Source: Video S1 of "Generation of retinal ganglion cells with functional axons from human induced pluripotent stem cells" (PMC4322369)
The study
The authors grow human iPSCs (line 409B2) as floating 3D aggregates, then attach them to a coated dish with BDNF. They test the identity of the cells at the margin of the attached clump (the presumed retinal ganglion cell region), and the structure and function of the axons radiating from it.

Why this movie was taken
It is one of the tests of axon function. Cholera toxin subunit B conjugated to Alexa Fluor 555, an axonal tracer (shown in yellow), was injected into the ganglion cell region, and time-lapse imaging on a DeltaVision Elite began immediately afterwards. The text cites this movie for injection without mention of a drug; colchicine is cited with Videos S2 and S3. Single panel, one colour. The printed clock runs from 0 to 79.92 s over 56 frames, about 1.45 s apart. Scale bar 15 µm. The direction of the cell bodies is not marked.

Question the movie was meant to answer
Does tracer-labelled material move along the axons, and if so, in which direction and how fast?

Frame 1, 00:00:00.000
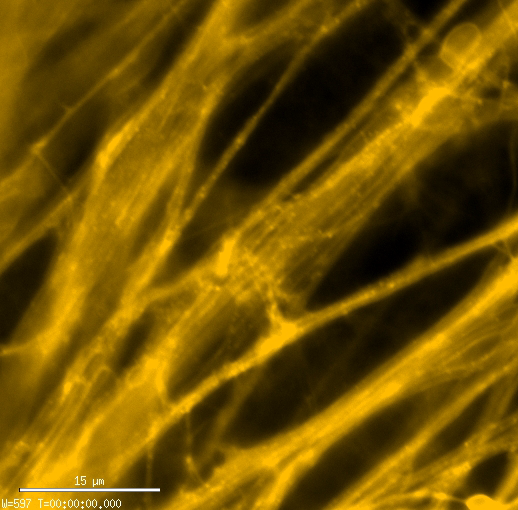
The axons of these human iPSC-derived retinal ganglion cells have gathered into fascicles, with thinner strands crossing between them; fine parallel striations within the broad bundles fit many axons adhering side by side. A slender fascicle meets a neighbouring bundle through a bright, triangular junction, where axons probably cross or change partners.

In other neurons, cholera toxin B binds the ganglioside GM1 on the plasma membrane, is endocytosed, and travels in membrane-bound carriers along microtubules. Because axonal microtubules point their plus ends away from the soma, kinesins drive carriers outward and dynein drives them back, typically at around one micrometre per second. Such a carrier could cross much of this roughly 55 µm field within the 80 s recording. The experiment asks whether these axons have that machinery working.

Already at time zero, tracer marks whole fascicles, so its arrival is not what we will watch. Diffuse label along the axons probably reflects mostly surface membrane, perhaps bound directly as injected tracer spread. Brighter puncta dot several thin axons and bundle edges; they could be endocytic carriers, but also varicosities or membrane clusters. Only displacement will separate these, and without the somata marked, direction along an axon cannot yet be called anterograde or retrograde.

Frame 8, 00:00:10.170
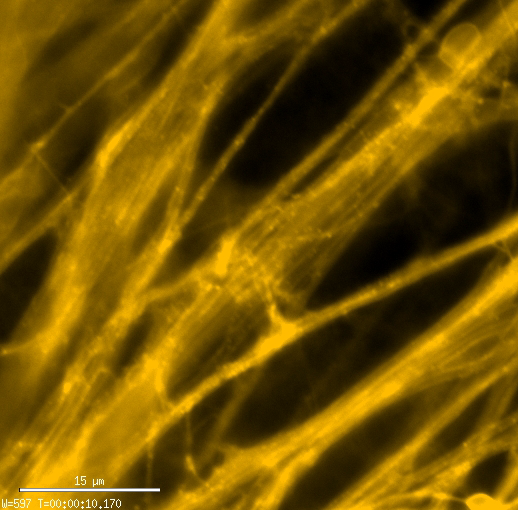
Over these ten seconds the axons keep their fascicles, and no labelled carrier runs along them at motor speed. What does move is slow. The beads spaced along the isolated thin axon between the two main bundles shift together by about 0.2 µm, all toward the end where it joins the bundle beside the crossing patch, while the field as a whole stays within 0.1 µm. The arm of the triangular junction that forks toward the crossing patch also moves sideways, its inner prong by about 0.3 µm.

At about one micrometre per second a carrier would have travelled some 10 µm, so these beads are not cargo in continuous transit. A whole row advancing with its spacing kept fits varicosities or membrane clusters on an axon that is itself creeping along. The pair of puncta beside the crossing patch and the brightest punctum on the slender fascicle hold their places. Diffuse label shows no advancing front, as expected if it marks already-coated surface membrane. Transport is therefore neither shown nor excluded yet.

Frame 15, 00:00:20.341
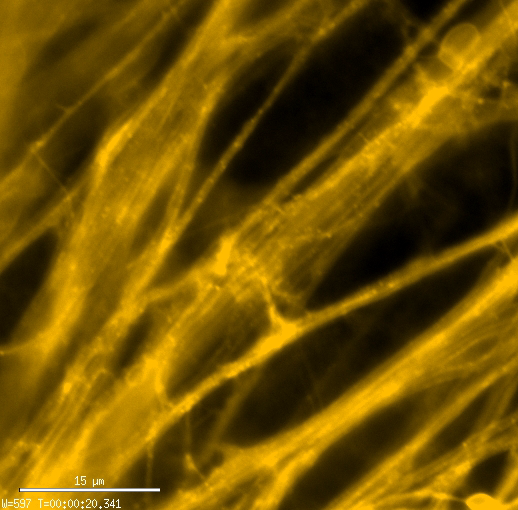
The axons still hold most of their tracer in place, but the isolated thin axon between the two main bundles goes on creeping. Its whole row of beads has now moved about 0.4 µm in 20 s, with its spacing kept. That is about 0.02 µm/s, far below motor speed, and strengthens the case that the beads are varicosities or membrane clusters carried by the axon. The pair of puncta beside the bright crossing patch stays put.

The slender fascicle beyond the triangular junction is less settled. One of its puncta, next to a faint cross-strand and farther out than the brightest one, moves about 0.3 µm away from the junction in these ten seconds, past neighbours that stay still. It could be a slow carrier, but also label gathered where the cross-strand touches and slides. The faint filament hanging from the junction swings sideways by about 0.5 µm over its far part, and the inner prong of the junction's forked arm keeps shifting toward the crossing patch.

In other cells, cholera toxin B takes minutes to be internalised in bulk, so surface label probably still dominates. Direction and speed of motor transport remain unresolved.

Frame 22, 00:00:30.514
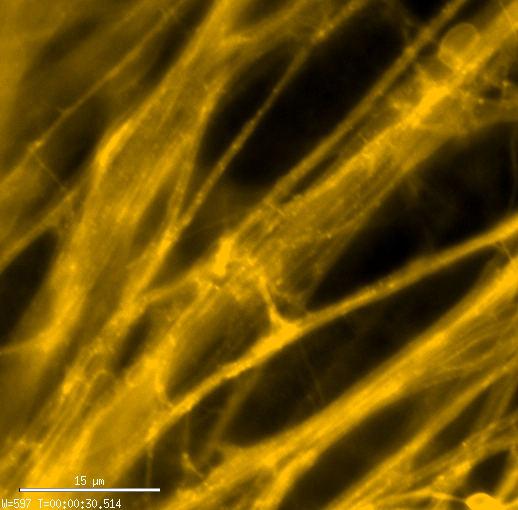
The main axon bundles stay anchored while the finer processes between them pull into new lines. The forked arm of the triangular junction resolves into a single strand: its inner prong brightens and has now moved about 0.75 µm since the start, while the outer prong fades. The two prongs may be adhering to each other, as axons do when they zipper together in other cultures, though a focus change could help. The thin strand below the slender fascicle, with its bright beads, shifts sideways by about 0.3 µm in ten seconds. A fine thread ties it to the bundle below, so it is a slack bridge rather than a free branch. The filament beyond the junction moves about 0.2 µm. These motions run across each process, so they are not axonal transport.

The bead row on the isolated thin axon has now crept nearly 0.6 µm, still in step, which favours an axon sliding as a whole. The punctum on the slender fascicle moves nearly another 0.5 µm away from the junction, about 0.05 µm/s. That is directed but too slow for steady motor-driven travel. Fast tracer transport, its direction and its speed remain unresolved.

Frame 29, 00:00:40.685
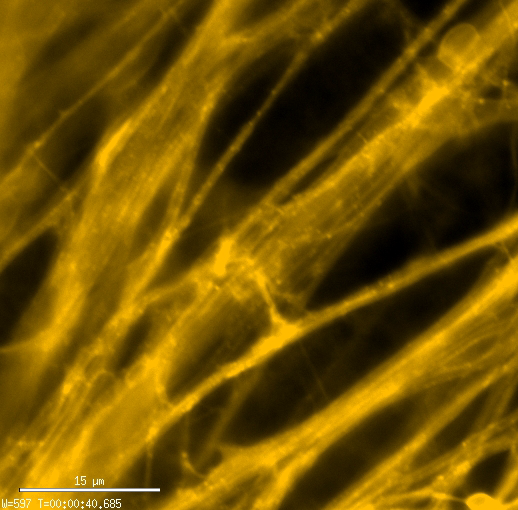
The axons keep their fascicles for another ten seconds, and I still cannot link any punctum into a run at motor speed. Small dots within the bundles beside the crossing patch vary subtly between frames, but no more than focus changes or unresolved neighbours could explain. The bead row on the isolated thin axon has now advanced about 0.8 µm in 40 s, at the same slow rate and with its spacing kept. Independent carriers would change their spacing, so the beads most likely ride on an axon that slides as a whole.

The faint filament hanging from the triangular junction lies straighter than before, its far part displaced by a further 0.3 µm. It is probably a slack process being pulled taut or shifted by fluid. The junction's arm, now a single strand, holds its line and continues as an arch toward the crossing patch. No bundle visibly brightens along its length, so there is no sign of net tracer delivery; balanced two-way traffic would not show this way. Direction and speed of motor transport remain unresolved.

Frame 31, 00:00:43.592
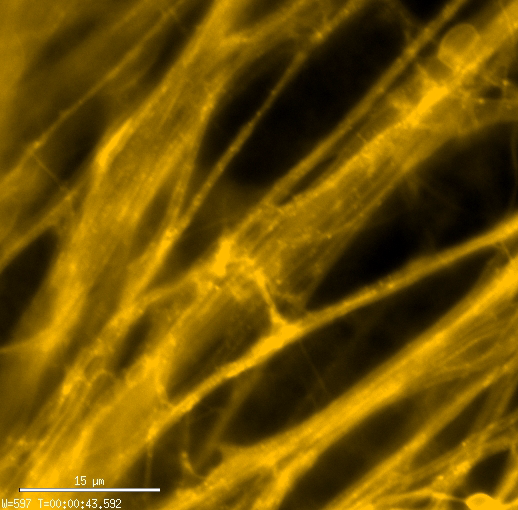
Over these three seconds the axons show little change in their labelled membrane, and no carrier run I can trust. Consecutive frames are the fairest test so far, because cargo at 1 µm/s would shift about 1.5 µm at each step, or nearly 3 µm in all. The pair of puncta beside the bright crossing patch and the brightest punctum on the slender fascicle shift by no more than 0.1 µm. The bead row on the isolated thin axon advances by only about 0.03 µm, which is its usual slow creep and cannot be seen by eye over so short a time.

Among the fine curved processes in the lower bundles, a small loop beside an existing arch keeps the outline it has had since the start. Any gain in its clarity here is no larger than the variation between frames, so it is not growing. The far part of the filament hanging from the junction still edges sideways. Transport direction and speed are still unresolved, and stationary label cannot by itself mean that the motors are inactive.

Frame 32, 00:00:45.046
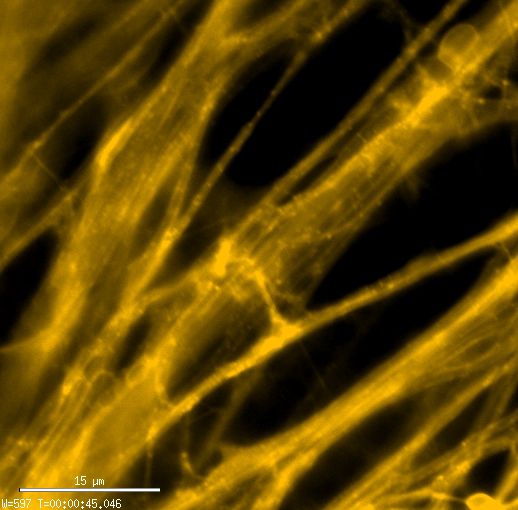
The axons did not visibly change over this single 1.45 s step, and no labelled carrier moves along them. The brightest punctum on the slender fascicle beyond the triangular junction, and the row of fine marks beside it, keep their places, whereas cargo at 1 µm/s would have shifted about 1.5 µm. At least that punctum is therefore paused, docked or part of the membrane, though one step cannot say for how long. The faint filament hanging from the junction also keeps its line, so its earlier sideways displacement is not continuing at a visible rate here.

The gaps between fascicles darken together across the field while the bundles keep their shape and dim only modestly. Every brightness level is shifted down by the same rule wherever it lies, so this is a change in background or display level rather than tracer being cleared or taken up. Faint out-of-focus strands are now harder to see, but need not have retracted. Transport direction and speed remain unresolved.

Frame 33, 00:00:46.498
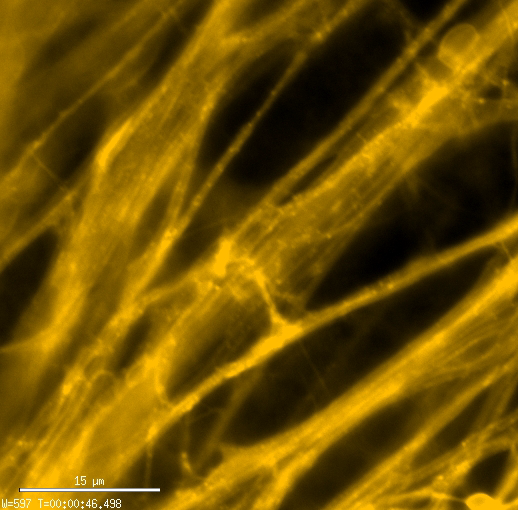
The axons again did not visibly change over this 1.45 s step, and no labelled carrier can be followed along them. The gaps between fascicles brighten back together, and the faint out-of-focus strands crossing them are easier to see again along the same paths. These strands therefore had not retracted, and the reversal within one step supports my reading that the earlier darkening was a change in background or display level rather than tracer leaving or entering the axons.

The brightest punctum on the slender fascicle beyond the triangular junction, with the fine marks beside it, has now held its place through two consecutive steps. Cargo at 1 µm/s would have moved nearly 3 µm, so this label is probably a paused or docked carrier, or a cluster in the surface membrane. The filament hanging from the junction also keeps its line. Transport direction and speed remain unresolved.

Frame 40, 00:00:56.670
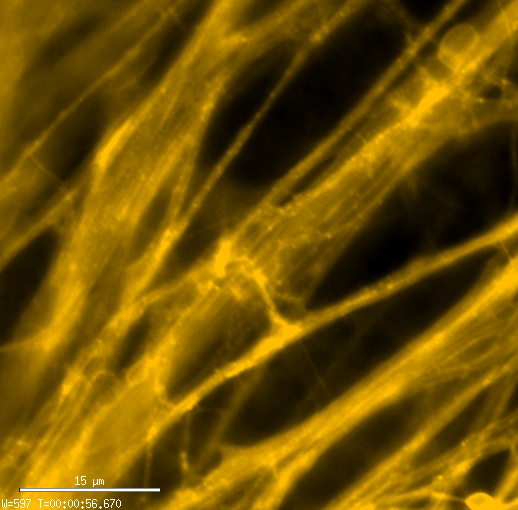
The axons keep their bundled arrangement for another ten seconds, and I still see no labelled carrier advancing step by step along one. The brightest punctum on the slender fascicle beyond the triangular junction remains near its place, as does the pair beside the bright crossing patch. Continuous transport at 1 µm/s would have carried either about 10 µm, so this label is still best read as membrane clusters, varicosities or docked carriers. The bead row on the isolated thin axon creeps another 0.2 µm, about 1.1 µm in all.

Other changes are mostly in the fine processes. The weakest part of the small loop's outline, beside the arch in the lower bundles, stands out better by the end, so it is probably a real branch or membrane fold coming into clearer view rather than growing. The thread that ties the beaded strand below the slender fascicle to the next bundle fades, leaving the two beads nearly in line. The thread may have slackened out of focus or let go. Faint dots in the dim space beside the slender fascicle vary without a consistent direction. Transport direction and speed remain unresolved.

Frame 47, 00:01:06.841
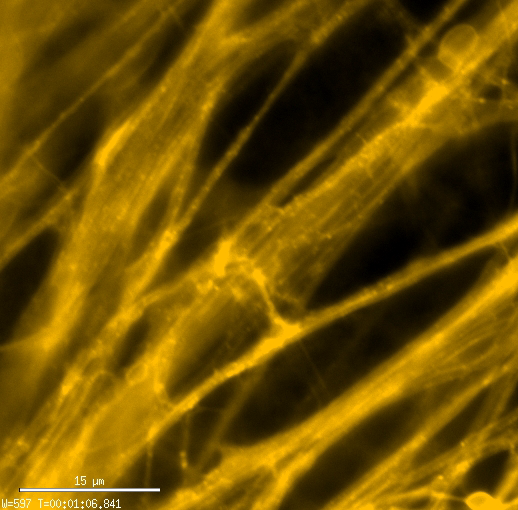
The axons hold their bundles, while the small loop beside the arch in the lower bundles becomes rounder. It already encloses a darker centre at the start of this interval. Over these ten seconds its long axis shortens slightly, from about 2.5 to 2.35 µm, its mean width stays near 1.8 µm, and its inner side separates more clearly from the bright bundle beside it. A loop that was drawn out is therefore rounding up slightly, or tilting into focus; it is not a new ring closing. Cholera toxin B on the surface would give this bright rim and darker centre if a slack branch curled on itself or a small membrane swelling stood off the bundle. At that size it is too large to be an ordinary endocytic carrier, and it does not travel along an axon.

The pair of puncta beside the bright crossing patch stays in place, and the faint dots in the dim space beside the slender fascicle rearrange without a directed run I can link. The bead row on the isolated thin axon has now crept about 1.3 µm, still in step. After 67 s, the direction and speed of motor transport remain unresolved.

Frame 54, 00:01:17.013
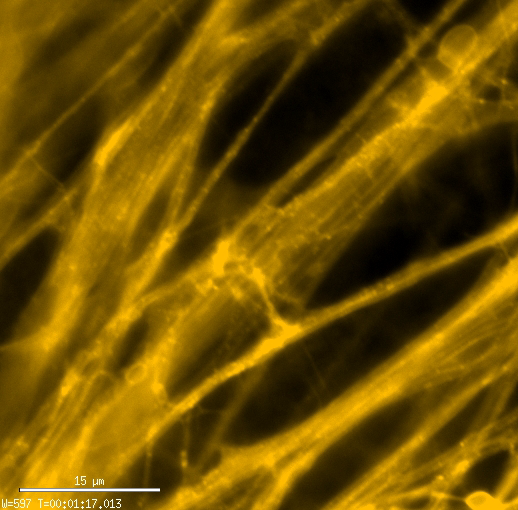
The axons hold their bundles for another ten seconds, and the ring beside the arch persists. Its rim stays complete and stands out a little more from its dark centre, while its mean diameter remains near 1.8 µm, its long axis shortens to about 2.2 µm, and it does not advance along the bundle. That fits tracer on the membrane of a curled branch or a small swelling better than cargo on a motor. Fine cross-strands elsewhere, such as the one bridging to the thin axon at the far left, also look crisper by the end, so a slight focus shift probably contributes.

The isolated thin axon keeps creeping at about 0.02 µm/s, now 1.5 µm in all, and the bright contact near its far end has moved along with it. The axon and its attachment therefore slide together. The pair of puncta beside the bright crossing patch remains in place. Small dots in the dim space beside the slender fascicle fade and reappear without a run I can link, so they could be short-moving carriers or specks on out-of-focus membrane. At 77 s, the direction and speed of motor transport remain unresolved, which does not show that transport is absent.

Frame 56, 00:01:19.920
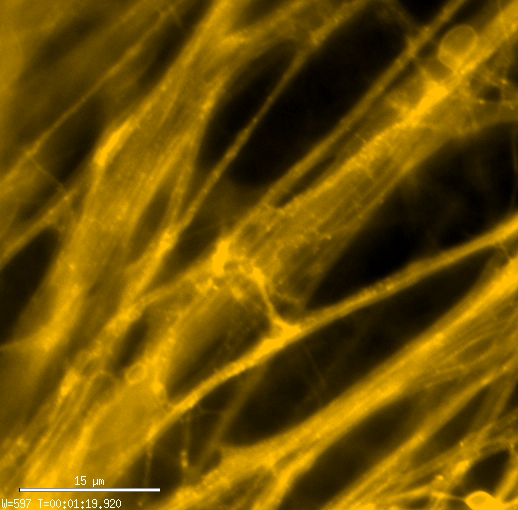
The axons show no clear change over these last three seconds, and no labelled carrier makes a run I can follow. Specks over the broad bundles and in the dim space beside the slender fascicle vary in contrast, but no more than neighbouring frames already differ. The ring beside the arch keeps its size and place, and so does the pair of puncta beside the bright crossing patch, which fits label held in surface membrane or docked compartments.

By the end of the recording, tracer clearly outlines the axon membranes, a few slack processes have bent or shifted, and the isolated thin axon has slid by about 1.5 µm with its beads in step. A carrier at 0.3 to 1.5 µm/s and a third as bright as the stationary pair should have been traceable over a few frames, yet none emerges. Motors may still be working: carriers could be dimmer than that against the surface label, move only in brief steps between frames, or still be few so soon after injection. Sparser label, faster frames and marked cell bodies would be needed to show transport here and give its direction.

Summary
Human iPSC-derived retinal ganglion cell axons adhere into fascicles joined by fine bridges. Injected cholera toxin B already coats them at 0 s, and in other neurons it binds GM1 at the surface, is endocytosed, and rides motors along microtubules. Here label along the fascicles stays largely steady to 79.9 s, with no advancing front, so it is probably mostly surface membrane. Most bright puncta stay near their places, fitting varicosities, membrane clusters or docked carriers.

The clearest motion is slow and mechanical. The isolated thin axon slides along its length, carrying its whole bead row about 1.5 µm in 80 s with its spacing kept. The forked arm of the triangular junction shifts about 0.8 µm and resolves into one strand by 30 s, then continues as an arch toward the crossing patch. The filament hanging from the junction swings about 1.3 µm by 46 s, then steadies. A beaded bridge below the slender fascicle shifts about 0.3 µm between 20 and 30 s, and its thread to the next bundle fades by 57 s. A loop about 1.8 µm across in the lower bundles is present throughout and becomes rounder and clearer after 57 s.

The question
This movie does not show motor-driven tracer transport, so I can give neither its direction nor its speed. A search for carriers moving at 0.3 to 1.5 µm/s found none that kept going, although artificial ones a third as bright as the stationary puncta were found almost every time. Fainter, briefer or rarer carriers are not excluded, especially in the thick bundles and so soon after injection; in hippocampal neurons, carriers were imaged two hours after uptake, most were stationary at rest, and the moving ones went toward the soma (PMC5427517). One punctum on the slender fascicle creeps 1 to 2 µm away from the junction past fixed neighbours, at 0.02 to 0.05 µm/s. It could be slow cargo or a sliding contact. Unmarked somata prevent calling any movement anterograde or retrograde.

The companion recordings of sparse, thin axons are more telling. In Video S2 single puncta wander to and fro, and one runs roughly 8 µm in about 25 s; in Video S3 the axon traced has only stationary puncta. Both are cited with colchicine, so this may be its effect, but their treatment times are not marked.

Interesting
First, axons and their attachments slide. The isolated axon moves at a steady 0.02 µm/s (about 1.1 µm/min), its bright upper contact moves with it, and the foot of the far-left cross-strand shifts about 0.8 µm. Field drift is under 0.1 µm, so this is real. Zipper junctions between mouse olfactory axons move at 0.3 to 2 µm/min, set by adhesion and axon tension (PMC5478281), and bulk forward flow in chick axons is slower, near 0.005 µm/s (PMC5544698). Zippering or relaxing tension is therefore my favoured guess. Because those zippers stayed mobile under blebbistatin, cytochalasin and longer imaging would be better tests.

Second, the loop could be a curled branch or a membrane swelling caused by injection or light. I am confident it was there from the start, less sure why it rounds, since focus contributes. Z-stacks with cytoplasmic and actin markers, at varied light doses, would separate these.

Third, a rounded swelling about 4 µm across sits on an upper bundle throughout. It could be a bleb, an axonal spheroid or cell debris; rounded bodies also sit on the axons in both companion movies. Tubulin, mitochondrial and viability labels in uninjected controls would test this.

